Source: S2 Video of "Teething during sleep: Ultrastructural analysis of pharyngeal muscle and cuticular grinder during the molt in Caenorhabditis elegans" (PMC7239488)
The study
The authors use electron microscopy and light microscopy of staged C. elegans hermaphrodites to study how the pharyngeal cuticle, including the tooth-bearing grinder, is replaced at the molt from the fourth larval stage (L4) to adult. This molt takes place in lethargus, a sleep-like period without feeding movements.

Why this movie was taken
It adds live observation to the fixed electron microscopy samples. It shows the front part of one young adult at about the end of L4 lethargus, in a single transmitted-light view (apparently DIC) with no fluorescent marker. The pharynx is a muscular feeding tube made up, front to back, of procorpus, anterior bulb, isthmus and terminal bulb. The grinder is in the terminal bulb; behind it are the pharyngeal-intestinal valve and the intestine. Genotype is not stated for this movie (probably wild type). Frame interval, duration and scale are not given, and no clock or scale bar is visible in the frames supplied.

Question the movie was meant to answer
What happens in the pharynx and to the old larval pharyngeal lining around the end of lethargus?

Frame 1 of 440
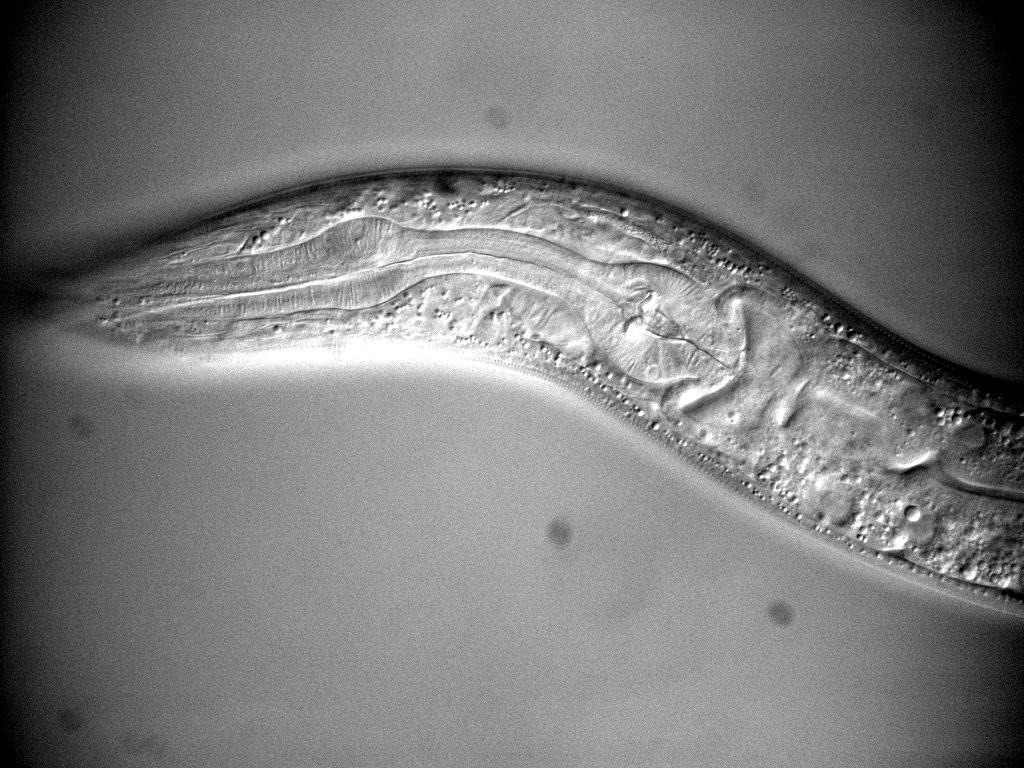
The pharynx is a tube of radially arranged muscle around a cuticle-lined, three-sided lumen, and here it appears to be at rest. When the myofilaments, which run from the outer surface to the lumen, contract, they pull the lumen open and draw in bacteria; when they relax, it closes. In the terminal bulb, muscle contraction also turns the cuticular grinder plates, which crush food before it passes through the valve into the intestine.

Because the lining is made of cuticle, it must be replaced at each molt. The cells beneath secrete a new lining and grinder, and the old one has to come loose and be cleared. Earlier work describes the front part leaving through the mouth and the back part being swallowed. The movie asks how this happens as pumping returns.

In this frame, fine cross-striations in the procorpus and anterior bulb mark the radial filaments, and the lumen is a narrow line running back through the isthmus, so it is closed or nearly so. The refractile grinder sits at the centre of the terminal bulb, ahead of the valve and granule-filled intestine. I cannot separate old lining from new here, and the mouth is out of focus. One frame also cannot tell lethargus quiescence from a pause between pumps.

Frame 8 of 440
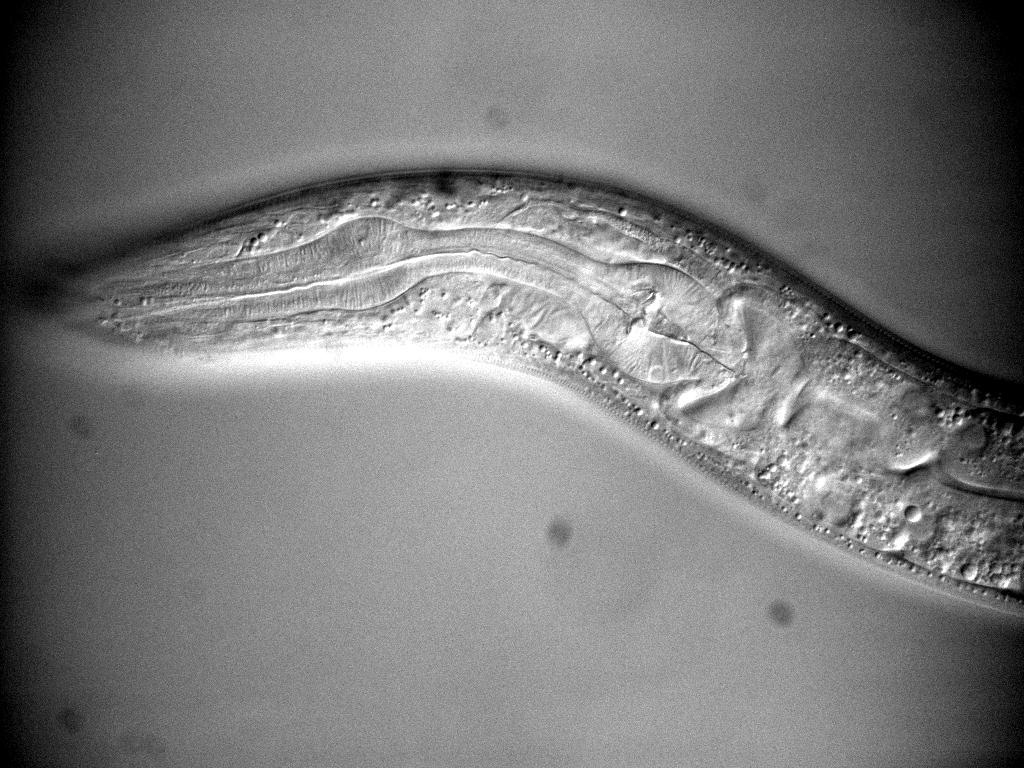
The terminal bulb makes one contraction and relaxes, so the pharyngeal muscle is not fully quiescent and the still pharynx in frame 1 was a pause before this movement. In frames 2-4 its radial muscle holds the lumen open as a triangular space just behind the grinder, and the plates shift. By frame 5 the space has collapsed and the plates are close to their starting position.

As the bulb lets go, the rear half of the isthmus opens instead: its lumen splits into two lines at frames 5-6, and the opening shrinks back toward the bulb by frame 7. A shorter opening runs behind the grinder toward the valve. This is probably peristalsis, the backward wave that in feeding worms follows some pumps and carries food from isthmus to bulb (PMC6499512).

The procorpus and anterior bulb do not visibly open. In a feeding adult, corpus and terminal bulb contract almost together, so this is probably a twitch of the rear pharynx like those described before ecdysis. The isthmus lumen straightens during the contraction and is wavy again by frame 8, which suggests that the bulb pulls lengthwise on a flexible lining.

Such movements could help work the old lining loose, but no cuticle has visibly detached yet.

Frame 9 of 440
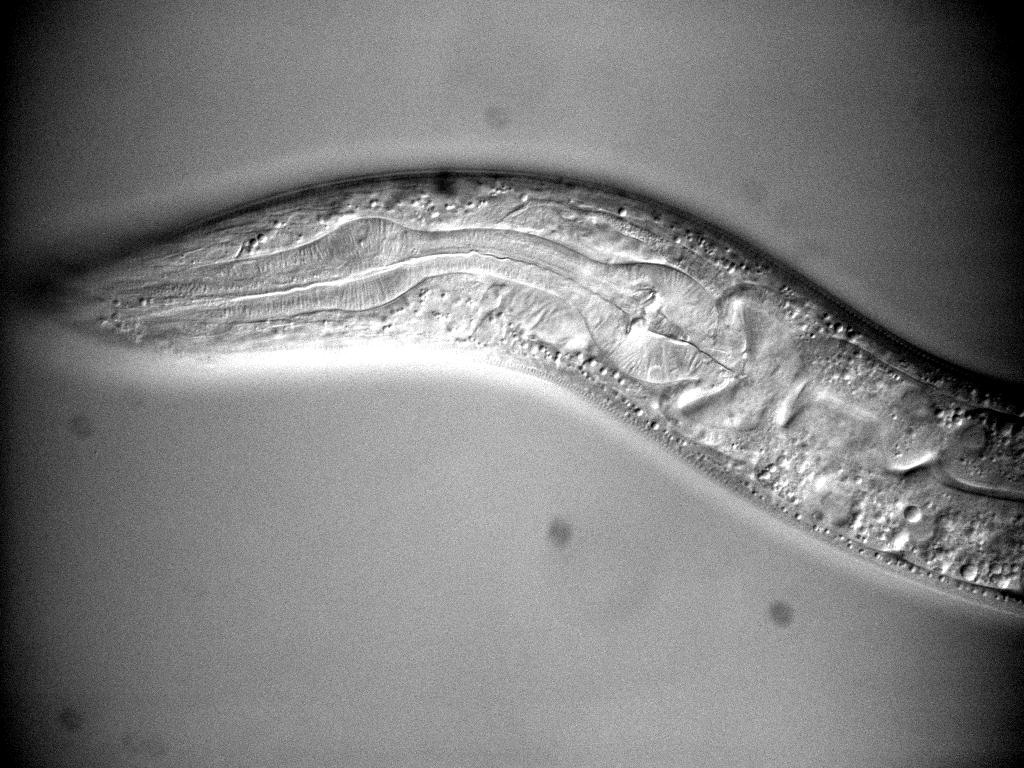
The pharynx stays at rest after the twitch. The lumen is still a narrow line through the procorpus, anterior bulb and isthmus, the isthmus lining keeps its slight waviness, and the grinder plates and the closed lumen behind them hold the position they had in frame 8. The radial muscle therefore remains relaxed, with no second contraction following directly on the first. That fits isolated twitching better than sustained pumping, but one frame step of unknown length cannot establish a rhythm.

The head and body wall also stay essentially in place, so nothing here suggests that the worm is pulling against its old cuticle. No piece of lining has visibly separated from the pharyngeal wall.

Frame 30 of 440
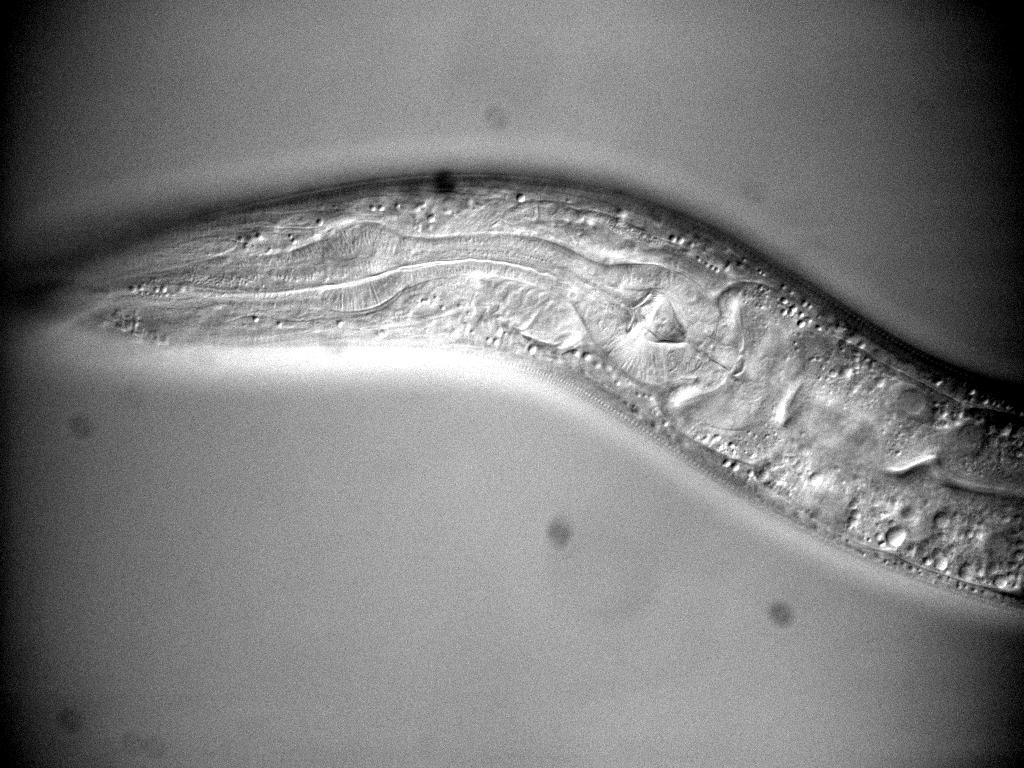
The terminal bulb is now contracting repeatedly, so the first twitch was not a single event. Its radial muscle pulls the lumen into a triangular space behind the grinder at frames 16-18, lets it close by frame 19, and has opened it again here. With the opening at frames 2-4, the contractions come about 14 frames apart, a slow and fairly even rhythm. After the second one, the rear isthmus again opens as the bulb relaxes, at frames 19-20, so the probable peristaltic wave is also repeating.

The corpus lumen stays a narrow line even while the bulb is open, in both contractions. This strengthens the view that the rear pharynx is acting largely without the corpus, unlike a feeding pump. The isthmus lining again smooths out as the bulb contracts, supporting a lengthwise pull.

The head also shifts and tilts slightly, putting the procorpus partly out of focus, perhaps because the body is stirring. The repeated grinder motion probably strains the old lining's attachments, but none has visibly come free.

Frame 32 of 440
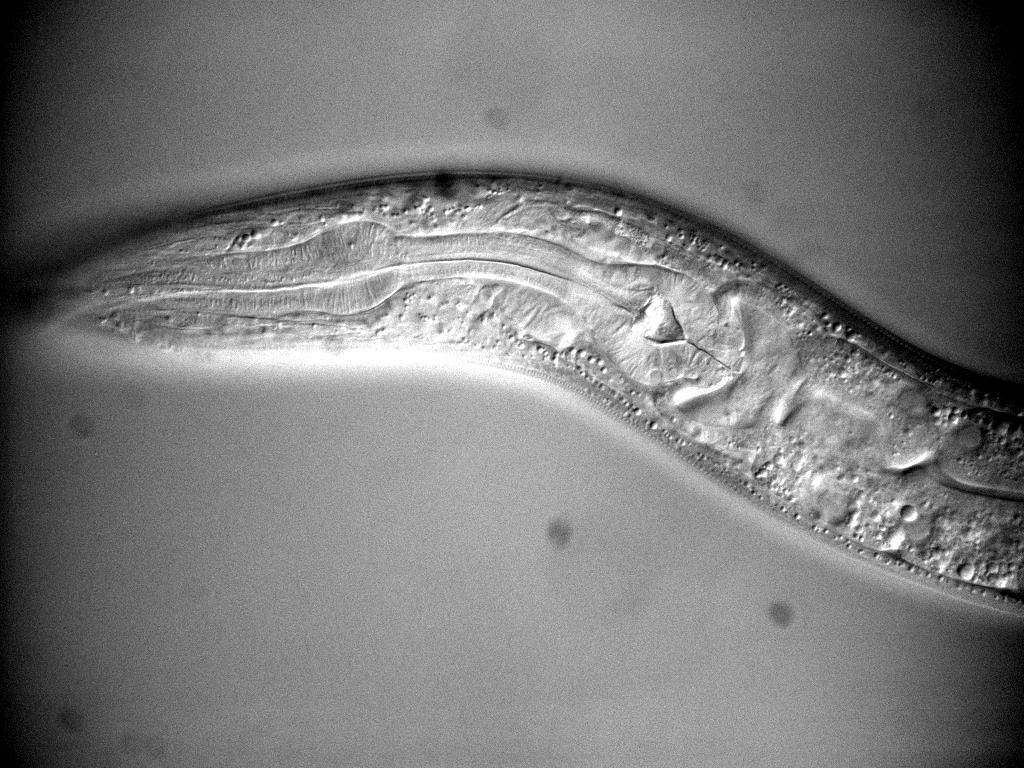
The terminal bulb is still fully contracted. Its muscle opened the lumen at frame 30 and holds the triangular space by the grinder open through frames 31 and 32, while the lumen behind it shows as a fine line toward the valve. The first two contractions also lasted about three frames, so this one is of ordinary length so far. The isthmus lining goes from slightly wavy to a smooth curve, as expected if the bulb is pulling it lengthwise. The corpus lumen stays narrow.

A change in focal depth or a slight roll of the worm complicates this reading: round nuclei in the bulb, the radial striations of the procorpus and a row of droplets beneath the body wall come into view, while the body outline barely moves. The head tilt I took as possible stirring in frame 30 may therefore be partly a depth change. No lining has visibly detached.

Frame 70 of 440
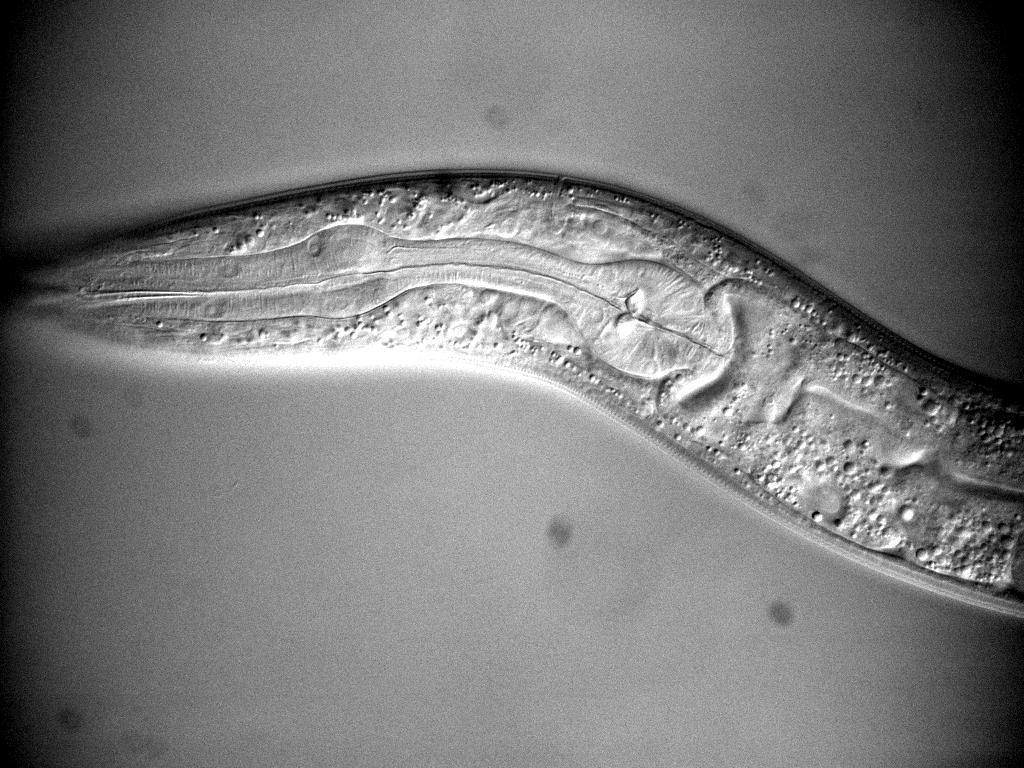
The terminal bulb goes on contracting and relaxing on its own. The contraction of frames 30-32 is over by frame 33. The muscle opens the triangular space again at frames 44-46, closing in frame 47, and once more at frames 59-61. The openings now begin near frames 2, 16, 30, 44 and 59, a steady rhythm of 14-15 frames, and the bulb is at rest from frame 62 to 70.

Each release is followed by an opening of the rear isthmus that moves back toward the bulb, clearest at frames 47-49. The probable peristaltic wave thus belongs to the cycle. In feeding worms only about one pump in four is followed by peristalsis (PMC4791602).

The corpus lumen stays narrow throughout. In other work, bulb contraction without corpus contraction also appears when pharyngeal muscle is stimulated directly with the nervous system silenced (PMC4791602), so the bulb muscle may be firing from its own excitability while the corpus lacks its nerve drive.

A focus change at frame 70 reveals corpus nuclei and a sharper isthmus lumen. The body remains still, and no lining has visibly detached.

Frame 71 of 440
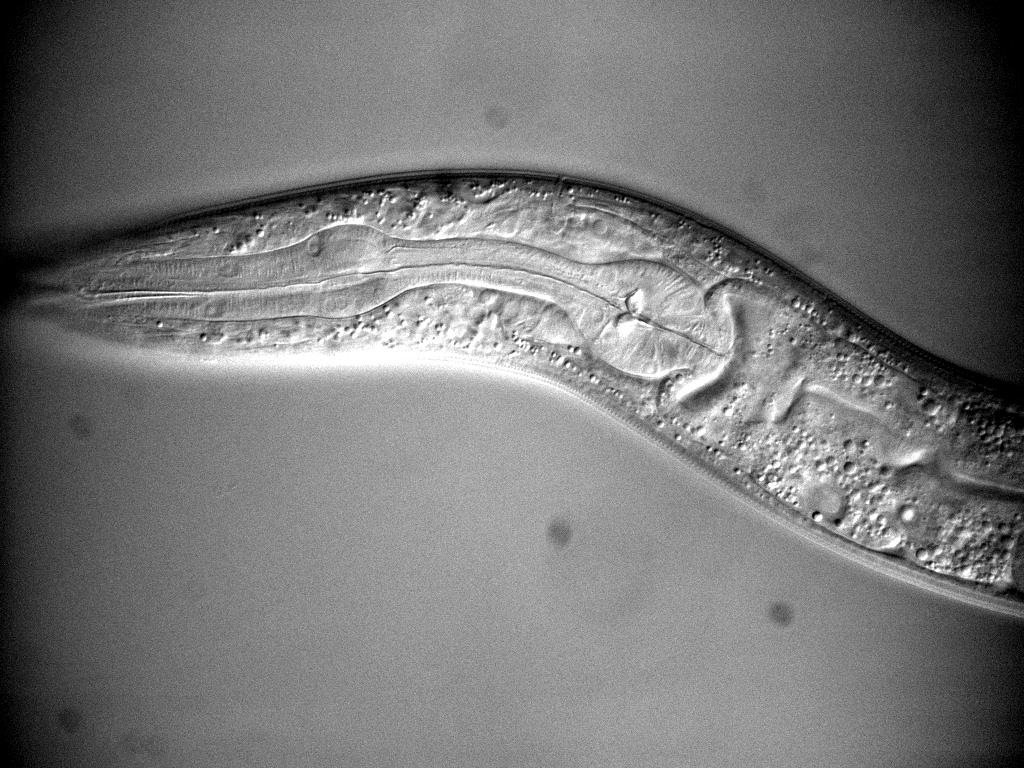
The pharynx stays at rest across this single step. In the terminal bulb the muscle is relaxed: the grinder plates keep their position and the lumen behind them is still a thin, closed line running to the valve. The corpus lumen is also narrow. On the roughly 14-frame rhythm, the next bulb contraction would fall around frames 73-74, so a relaxed bulb here fits the gap between beats but does not test whether the rhythm continues.

The isthmus lining follows a fairly smooth curve although the bulb is relaxed. This weakens my earlier use of its straightening as a sign of lengthwise pull, since focal depth may also affect how wavy it looks.

The valve region and front of the intestine do not visibly change, and nothing is seen passing into the gut. No lining has visibly come loose, so shedding is either still ahead or not resolvable in this view.

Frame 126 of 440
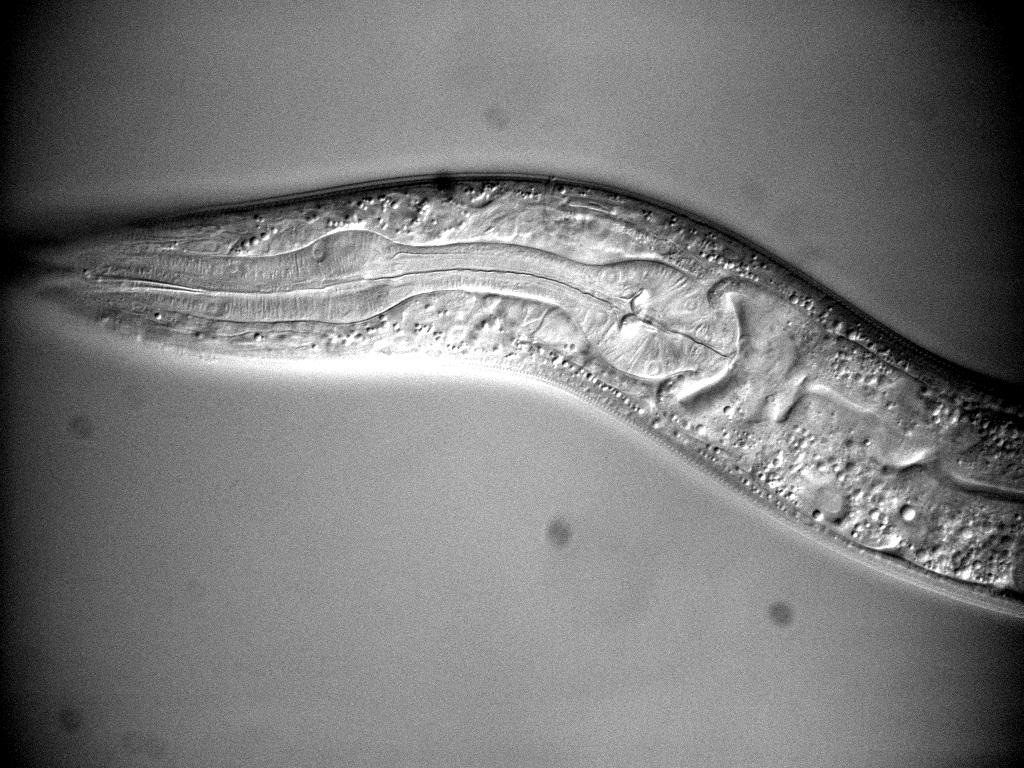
The terminal bulb keeps beating. Its muscle shifts the grinder plates at frames 78-79 and again at 118-120, and it is at rest by frame 126 with the lumen behind the plates closed. The first of these comes about 19 frames after the beat at frame 59, the longest gap so far. Between them the focus sweeps away from the midline, so the isthmus and grinder fade from view around frames 94-108. Plate shifts near frames 92-93 and movement of the bulb at 105-107 would fit the rhythm, but the depth changes at the same moments make them uncertain.

After the beat at frames 118-120, the rear isthmus opens clearly as two lines at frames 121-122 and closes toward the bulb by 123, the same backward wave as before. The isthmus lining is then wavy again with the bulb relaxed. Its smoother look at frame 71 may owe something to the different focal depth.

The corpus lumen stays narrow, so feeding-type pumping is not evident. The front of the head tilts slightly by frames 117-126 while the bulb stays in place, possibly a small body-wall muscle movement. No lining has visibly detached.

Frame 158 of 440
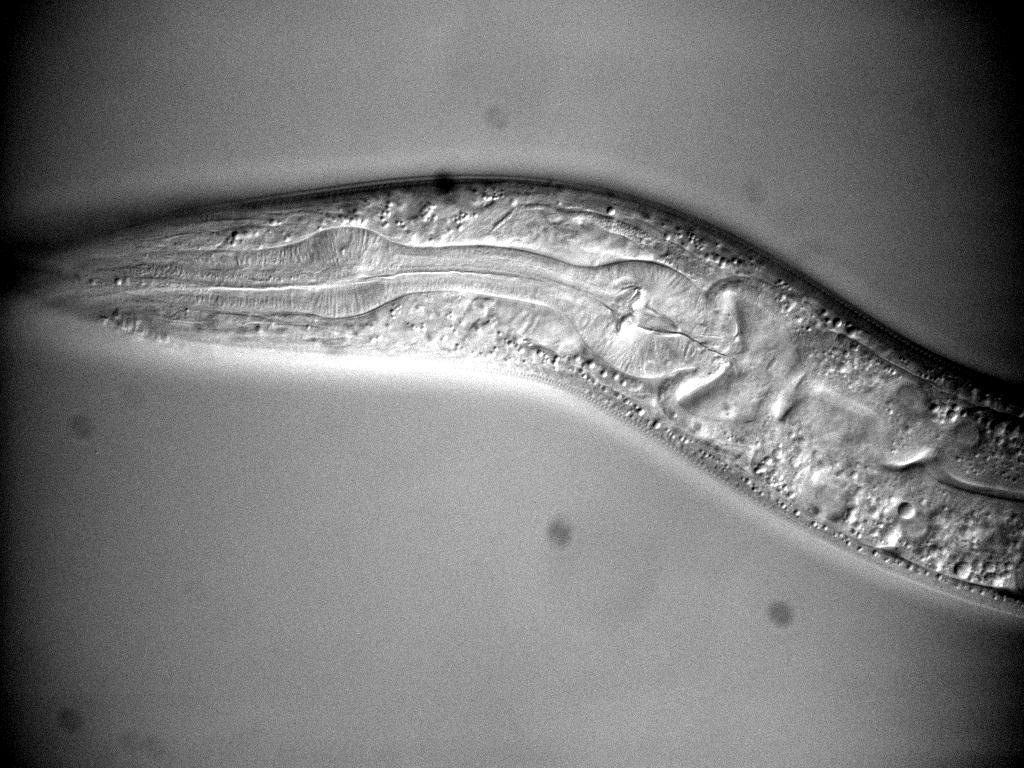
The terminal bulb keeps its rhythm. Its muscle pulls the lumen behind the grinder into a triangle at frames 130-132 and 146-148 and has released it by 133 and 149. At frame 158 a slender wedge opens behind the plates after a closed lumen at frame 157, probably the start of another contraction, although a shifted focal plane could also alter this outline. The spacing, 12-16 frames, stays close to the earlier beat.

Both releases are followed by the backward wave in the rear isthmus. At frame 133 the lumen is open over much of that half, at 134 over a shorter stretch nearer the bulb, and by 136 only a small kink remains just ahead of the bulb. A moving opening of this kind is hard to explain by passive recoil alone and favours peristalsis of the isthmus muscle.

The corpus lumen stays narrow at both full openings, so the rear pharynx still beats largely without the corpus. A granular strip beside the procorpus lumen becomes clearer by frame 158; it may be a pharyngeal gland process, which runs forward through this muscle, but focus alone could have revealed it. No lining has visibly detached.

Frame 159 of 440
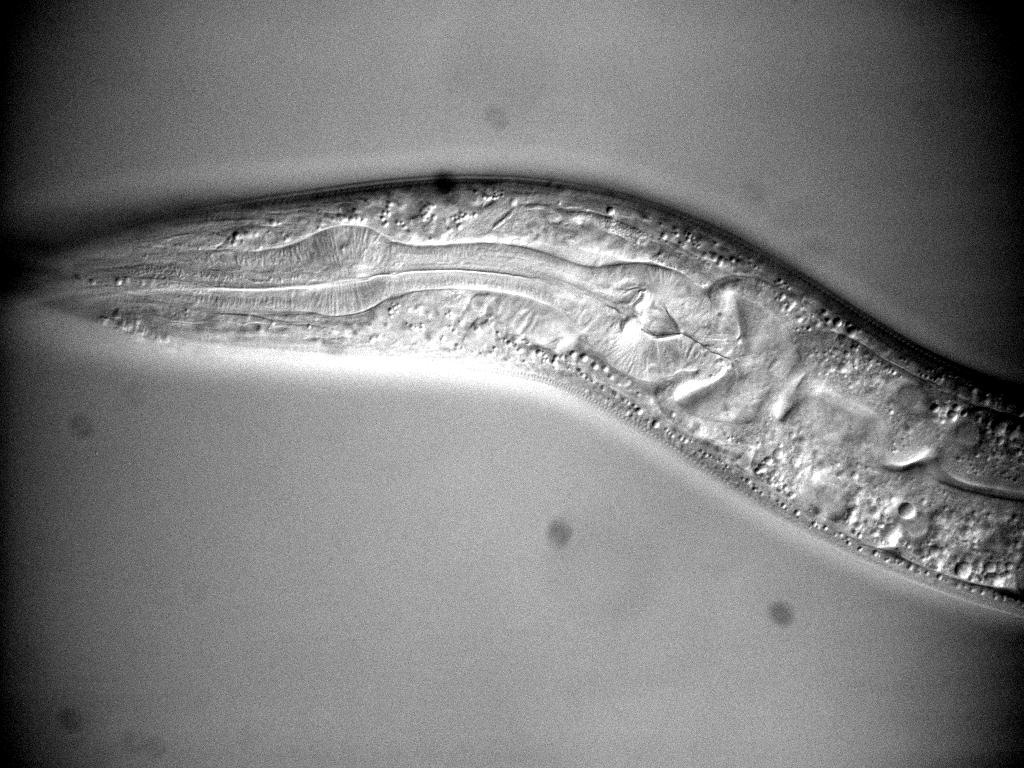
The terminal bulb is contracting again, as I suspected from the wedge at frame 158. In one frame step its radial muscle pulls that slender wedge behind the grinder into a broad triangle, and the plates shift slightly toward the intestine. The surrounding body wall and droplets stay equally sharp and in place, so a focus change is now an unlikely explanation.

The lumen was a thin closed line until frame 157, so the whole opening takes about two frames, as expected for a muscle twitch. This contraction starts 12-13 frames after the one at frame 146, which in turn came 16 after the one at 130, so the beat is repeated but not strictly regular.

The corpus and isthmus lumens remain narrow, so the bulb still acts largely without them, probably through its own excitability. Behind the triangle the lumen is a thin line to the valve, with nothing seen passing through. No old lining has visibly come free.

